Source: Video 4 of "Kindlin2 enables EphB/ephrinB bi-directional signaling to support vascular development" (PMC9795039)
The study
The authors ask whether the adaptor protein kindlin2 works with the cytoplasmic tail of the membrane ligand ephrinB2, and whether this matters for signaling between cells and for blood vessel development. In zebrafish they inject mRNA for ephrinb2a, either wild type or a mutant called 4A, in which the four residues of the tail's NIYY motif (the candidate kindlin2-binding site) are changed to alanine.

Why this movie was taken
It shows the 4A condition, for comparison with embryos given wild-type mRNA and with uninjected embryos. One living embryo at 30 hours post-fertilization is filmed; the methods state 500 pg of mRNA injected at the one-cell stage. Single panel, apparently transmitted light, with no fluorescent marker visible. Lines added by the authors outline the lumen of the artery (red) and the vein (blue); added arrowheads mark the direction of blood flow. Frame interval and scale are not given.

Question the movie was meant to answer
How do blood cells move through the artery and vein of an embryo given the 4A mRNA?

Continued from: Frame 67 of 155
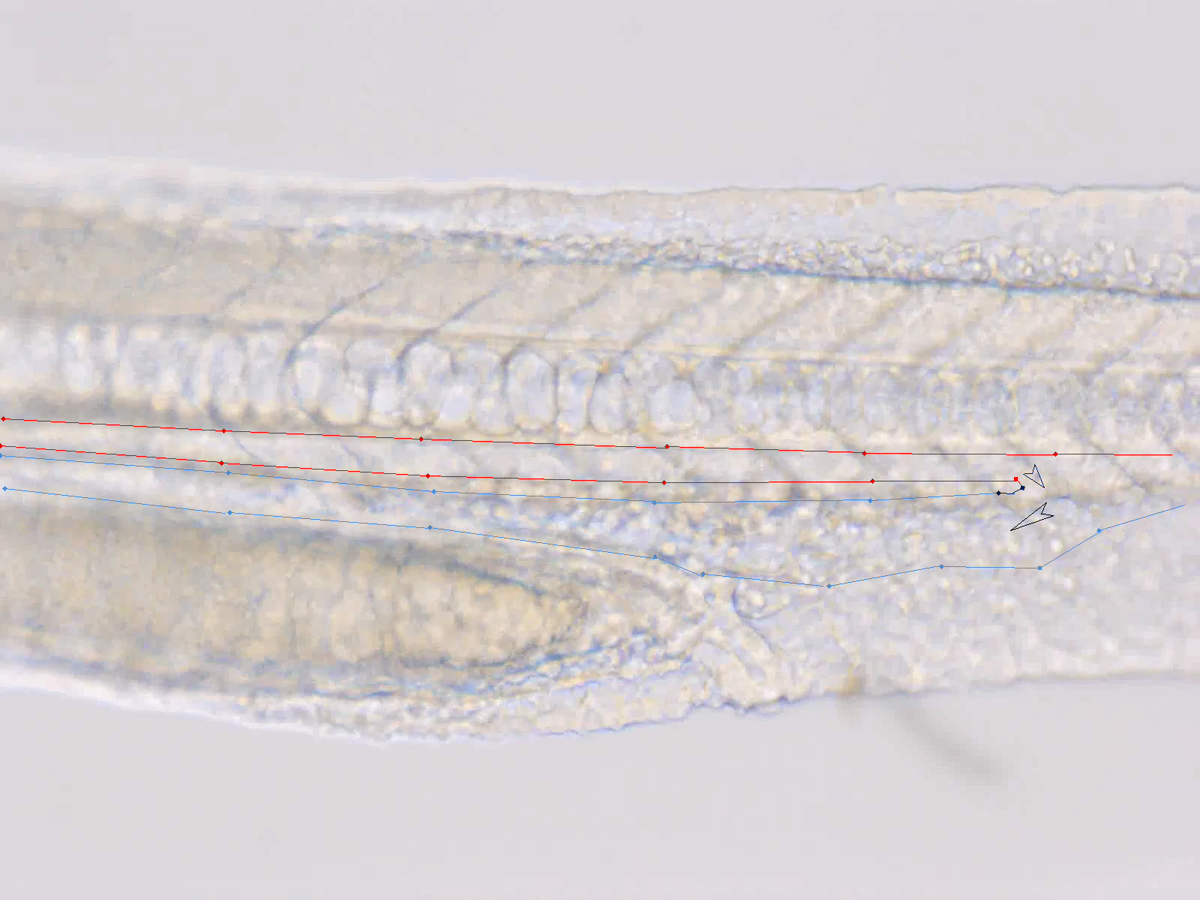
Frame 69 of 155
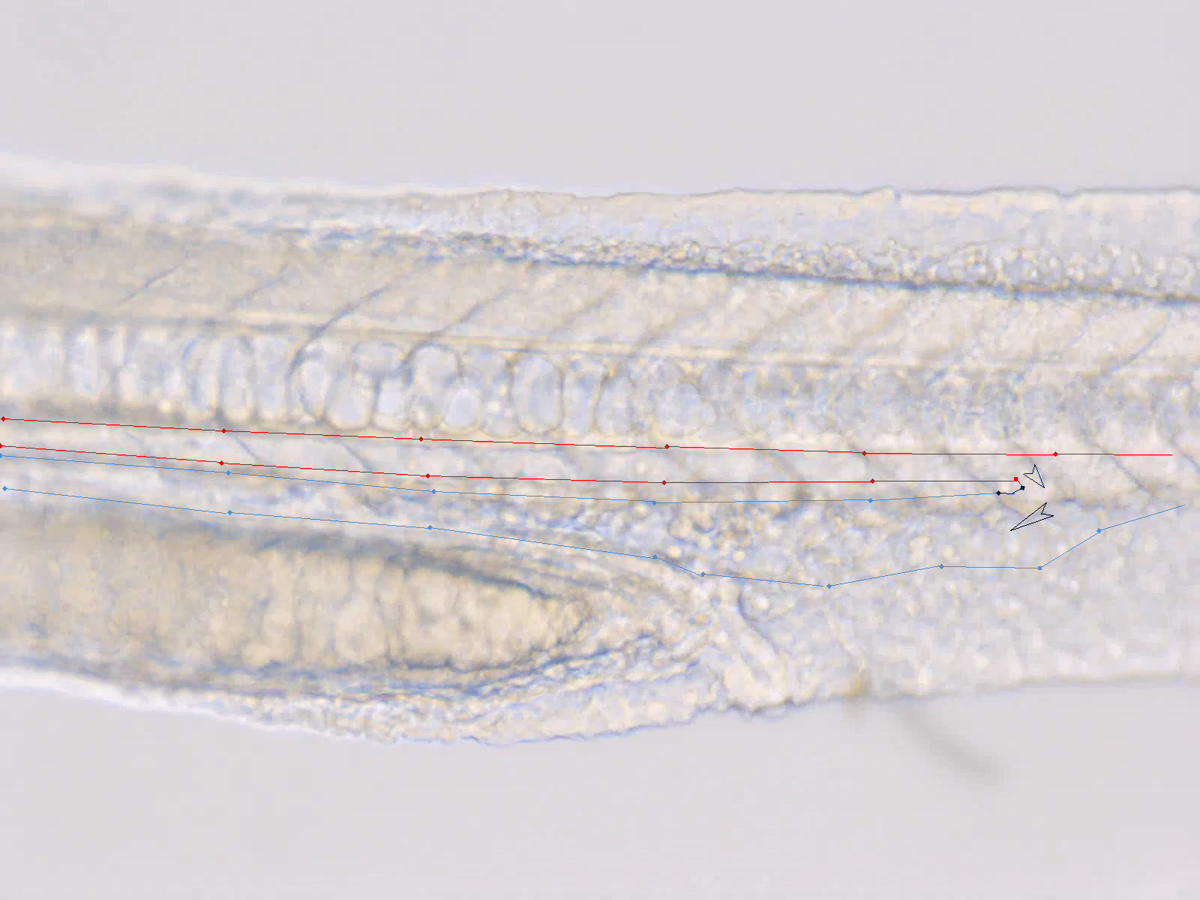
The arterial pulse is gathering speed. The cell above the yolk extension advances tailward by about 0.7 artery widths per frame once the body's own shift is discounted, faster than just before. In the vein, cells continue headward at about a third of a width per frame, though motion blur hides most of them for a moment.

The trunk moves ventrally by about a tenth of an artery width and tailward by about a fifth, with no somite bending or shortening. Trunk structures sharpen again as the plane returns, so the somite lines that become clear across the artery are tissue and not arriving blood cells. A disturbed mount or focus explains this at least as well as a relaxing twitch.

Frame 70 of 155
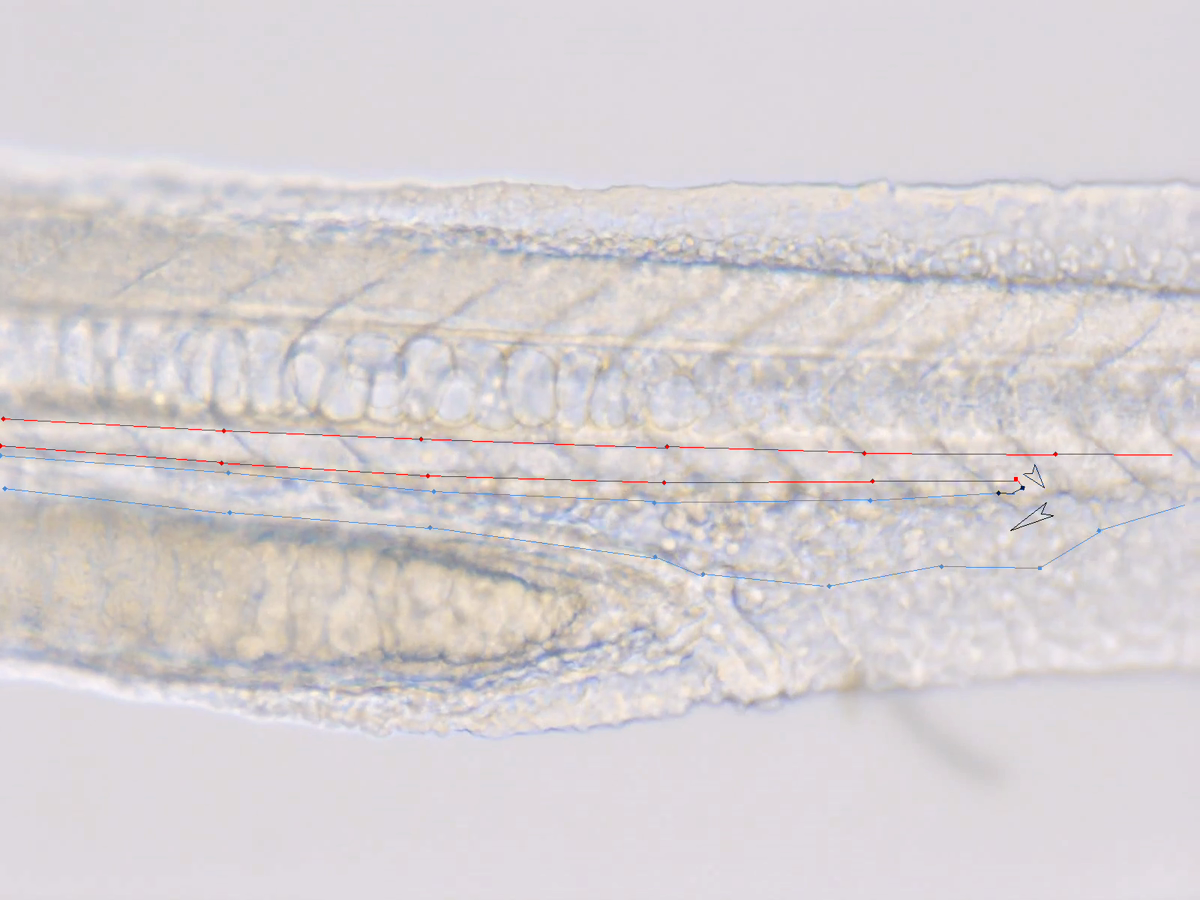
The heartbeat is near its peak push on the artery: relative to the tissue, arterial cells advance 0.6 to 0.7 artery widths tailward in this one step. In the vein about five cells can be followed, most of them moving headward by a quarter to a third of a width, so the two streams again run in opposite directions.

The whole trunk meanwhile shifts dorsally by about a quarter of an artery width and headward by about a fifth. Fixed patches in the vein share that shift and are wall, overlying tissue or plexus cells, whereas the blood cells move against or beyond it. Trunk and tail shift equally and the somites keep their shape, so movement of the mount or stage fits better than muscle contraction.

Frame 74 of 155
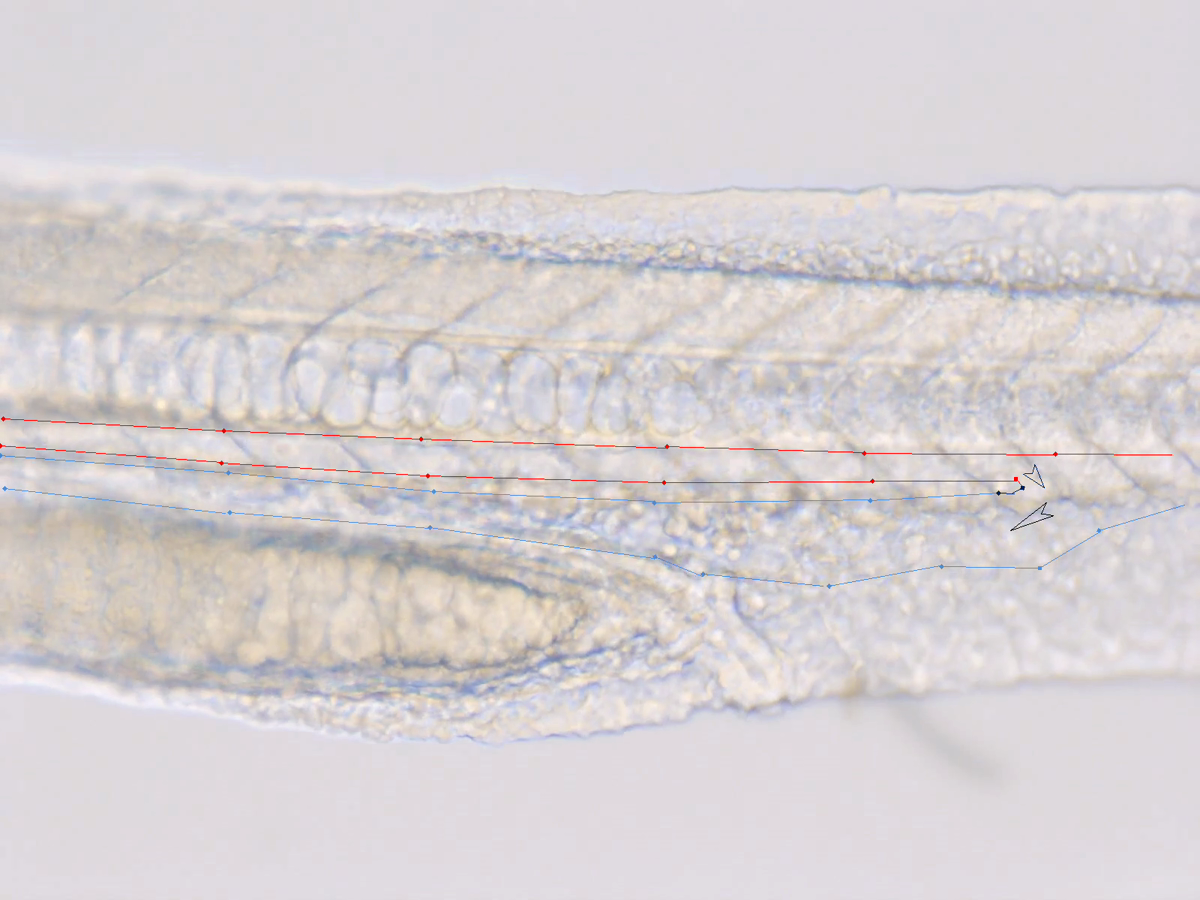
Blood passes briskly through the artery around the crest of a heartbeat. The cell above the yolk extension covers about three artery widths tailward, others farther back keep a similar pace of roughly 0.6 to 0.7 widths per frame, and a new cell enters from the head side. In the vein about eight cells travel headward, most near a third of a width per frame, while one beside the yolk extension is almost parked. The arterial stream is thus about twice as fast as the venous one, as expected where blood leaves a single narrow artery for a wider bed.

The trunk jitters back and forth and ends about a fifth of an artery width more ventral. Every region moves alike and the somites keep their shape, so vibration or settling of the mount is likelier than a twitch.

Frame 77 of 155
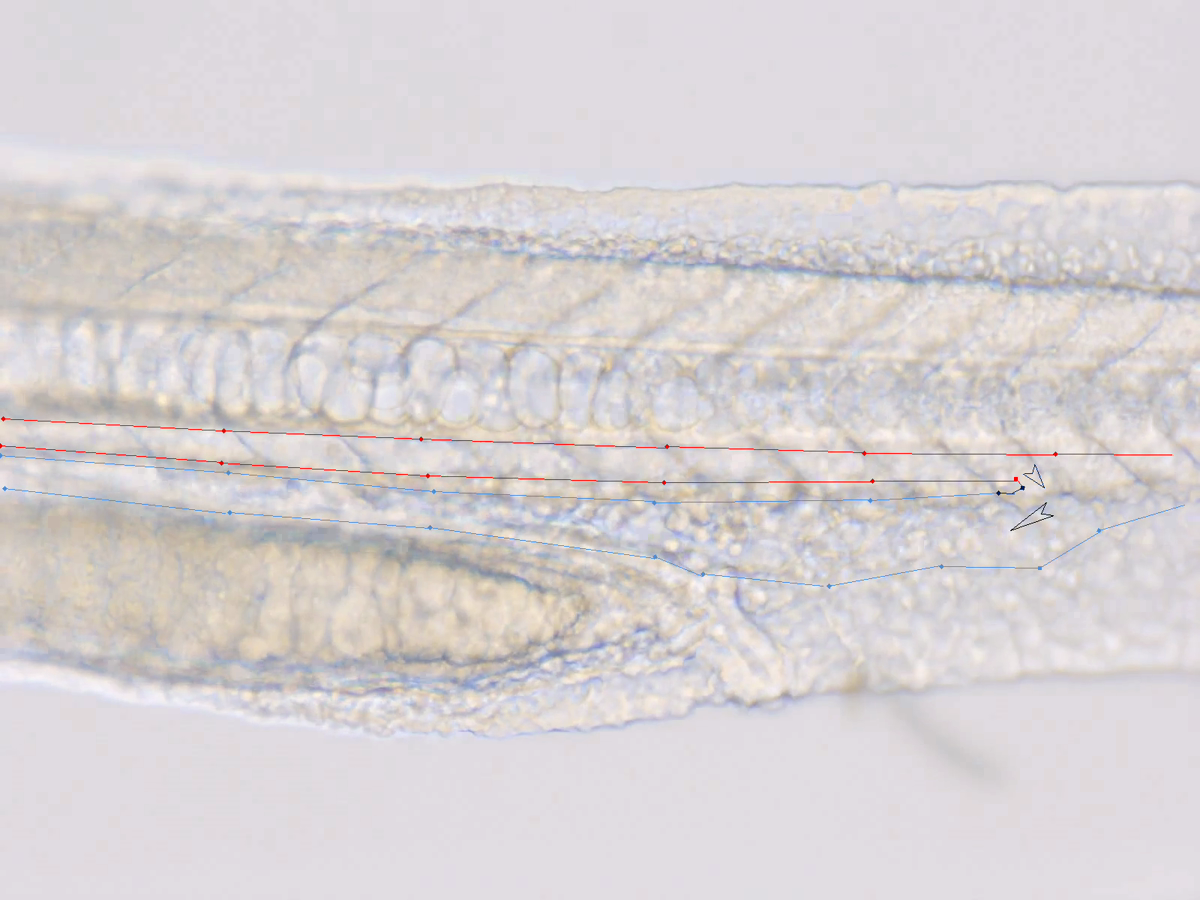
The artery is entering the slow phase of its pulse but keeps delivering blood. Four cells move tailward at 0.5 to 0.75 artery widths per frame, spaced along the vessel from above the yolk extension to the tail. Around eight cells can be followed in the vein, most moving headward at about a third of a width per frame; several run in file beside the yolk extension, and one there is nearly stationary.

The trunk rises dorsally by about a seventh of an artery width as a rigid piece, again more like mount movement than contraction. The somite boundaries move with it and the cells do not, which separates blood from tissue.

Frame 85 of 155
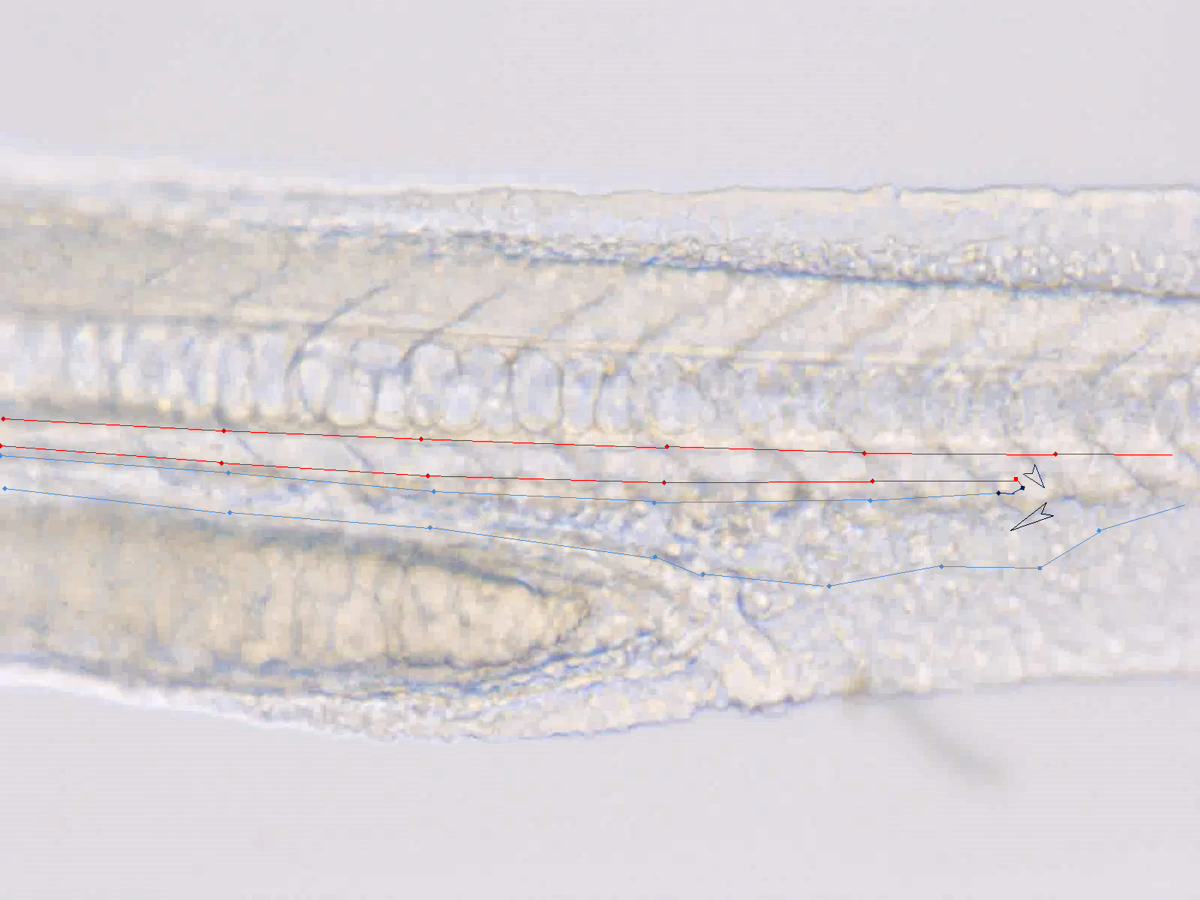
The circuit completes another beat: arterial cells slow early in the interval and speed up again by its end. Four can be followed tailward at 0.3 to 0.6 artery widths per frame, one of them advancing almost four widths above the yolk extension, and a new cell enters as the interval closes. The vein carries about nine cells headward, mostly at 0.2 to 0.35 widths per frame. Some of these have just come from the tail end of the vein and pass along its ventral edge, so cells held there rejoin the circulation. The creeping cell beside the yolk extension hardly moves.

The trunk drops ventrally by about an eighth of an artery width and notochord detail changes slightly, which fits a small tilt or refocus. Compression smooths the later moments but does not hide the moving cells. The patches that stay put in the vein are probably wall, overlying tissue or plexus cells.

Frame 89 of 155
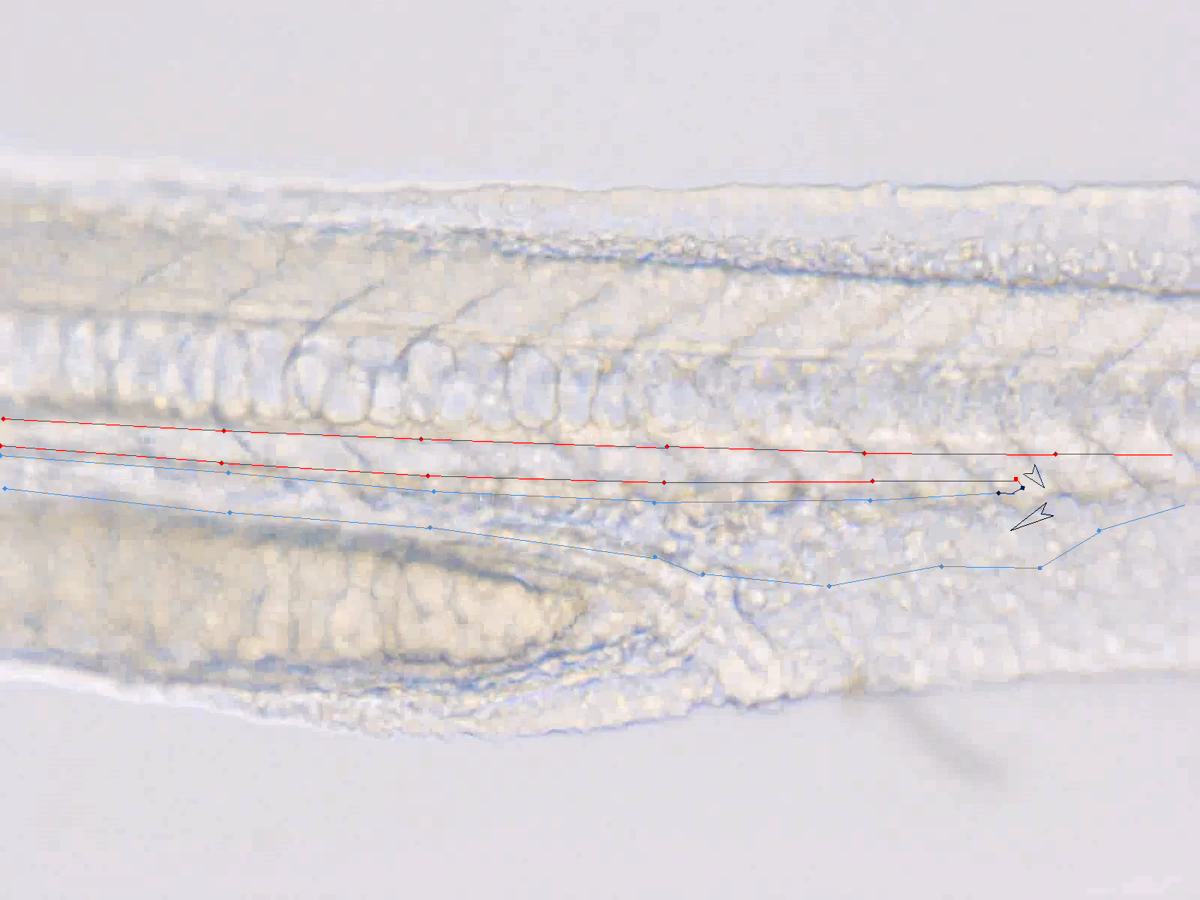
A fresh heartbeat drives the artery. A newly entered cell advances about three artery widths tailward, while an older one ahead of it manages less than two, so the gap between them narrows. The slower cell may be travelling near the wall. The vein continues to return cells headward, most at 0.2 to 0.3 artery widths per frame; fewer can be followed because compression blurs the fine detail.

Somites, notochord and yolk extension shift together by about a tenth of an artery width, dorsally and headward, without bending, which is most likely movement of the mount. The patches that keep their place in the vein belong to the wall, overlying tissue or the plexus.

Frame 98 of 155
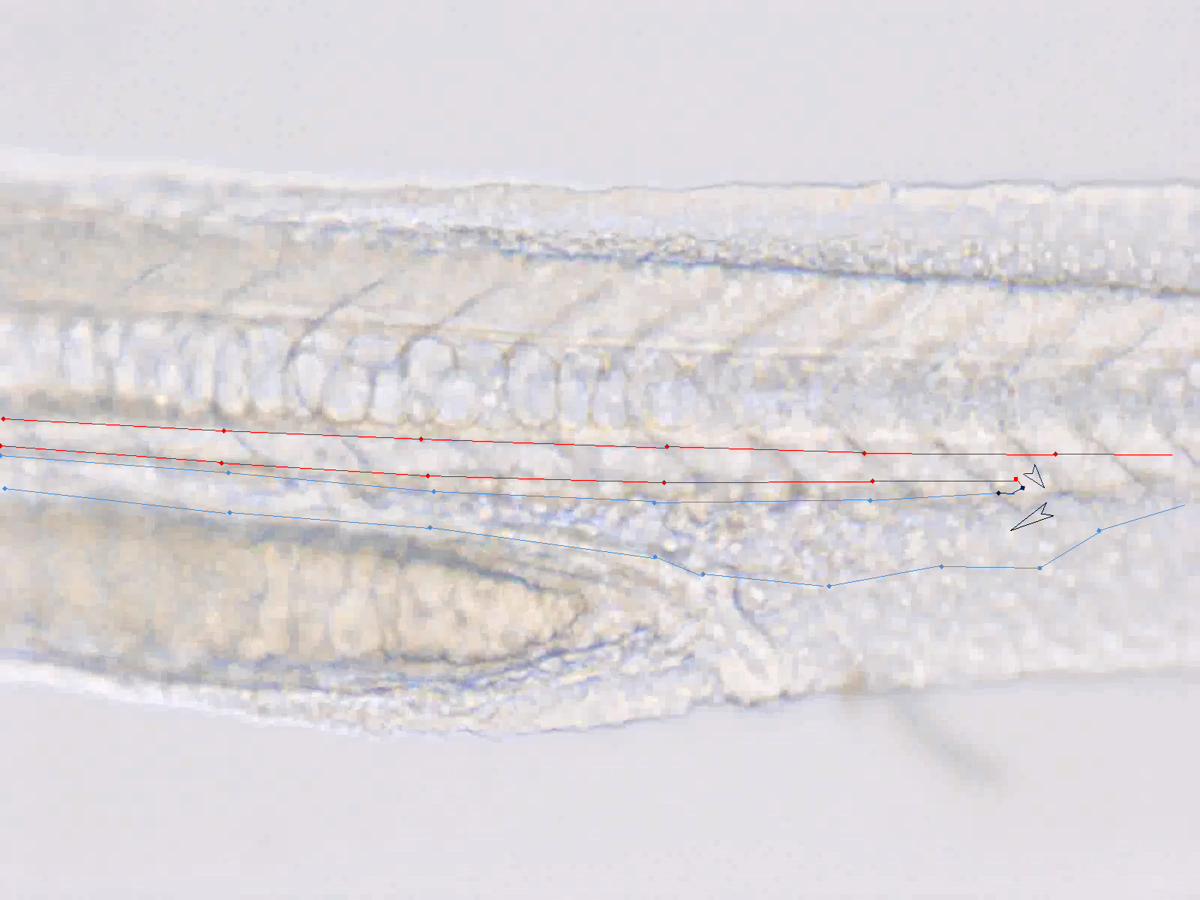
Blood continues through a slow phase of the pulse. Above the yolk extension one arterial cell travels about six artery widths tailward and catches up with a slower one that covers only about two. Differences in position across the lumen would explain the unequal speeds. Another cell enters from the head side before the end. With the body almost still, these paths cannot be tissue movement.

About nine venous cells can be followed, most moving headward at about a fifth of an artery width per frame. The creeping cell beside the yolk extension is now nearly parked. Where the vein widens, most packed cells stay put, but a few travel headward along the ventral edge toward the end of the yolk extension. The widened region therefore holds both a moving stream and stationary cells, which could be plexus wall, stroma or retained blood cells.

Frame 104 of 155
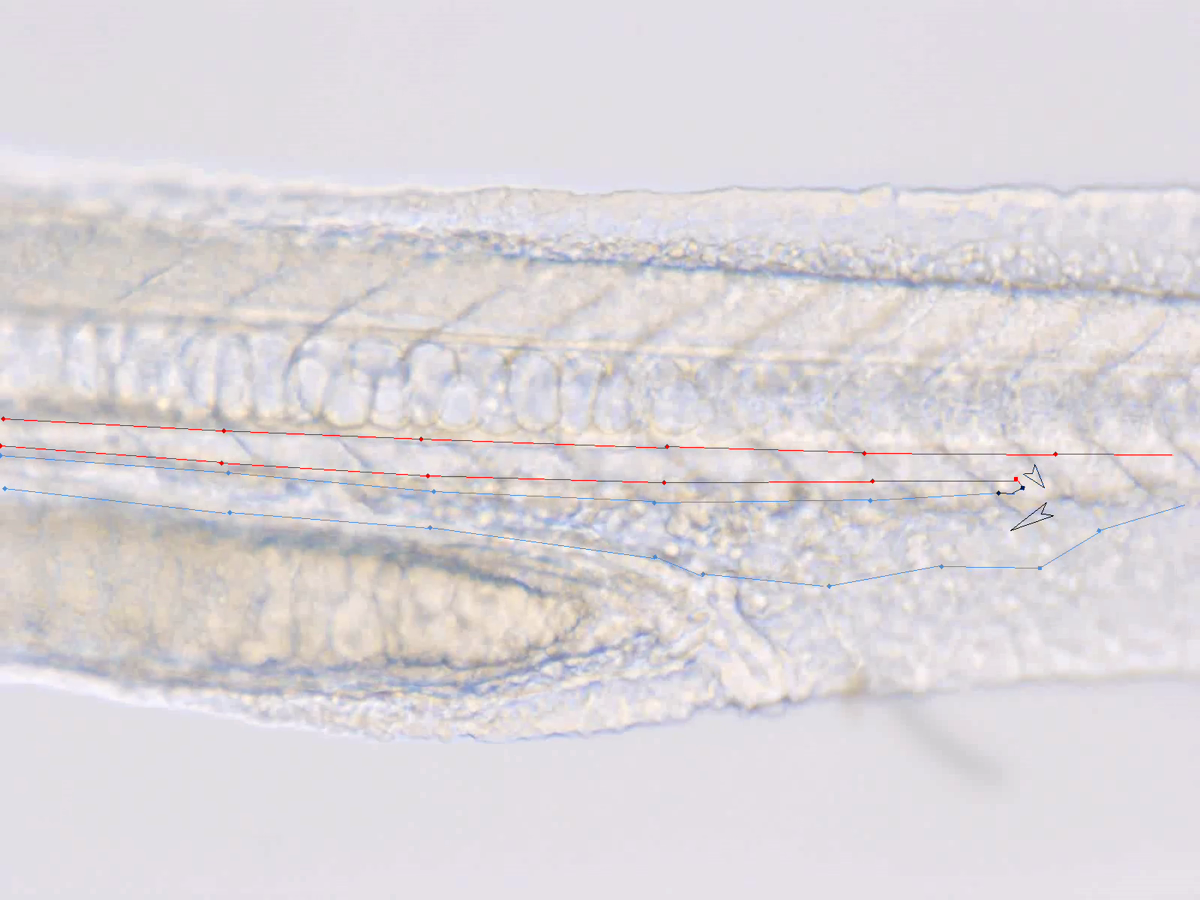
Another beat pushes blood tailward. A cell above the yolk extension moves about three artery widths, and one ahead of it about four, slowing as the pulse passes. The body is steady and fine detail returns part-way through, so the round cells stand out clearly from the fixed somite boundaries they cross.

In the vein about seven cells can be followed, most moving headward at about a quarter of an artery width per frame. Several reach the ventral edge of the widened vein just behind the yolk extension and slow sharply there. Blood may drop out of the main stream at this corner, or be delayed by contact with the wall. Flow past it continues, so the vein is not blocked.

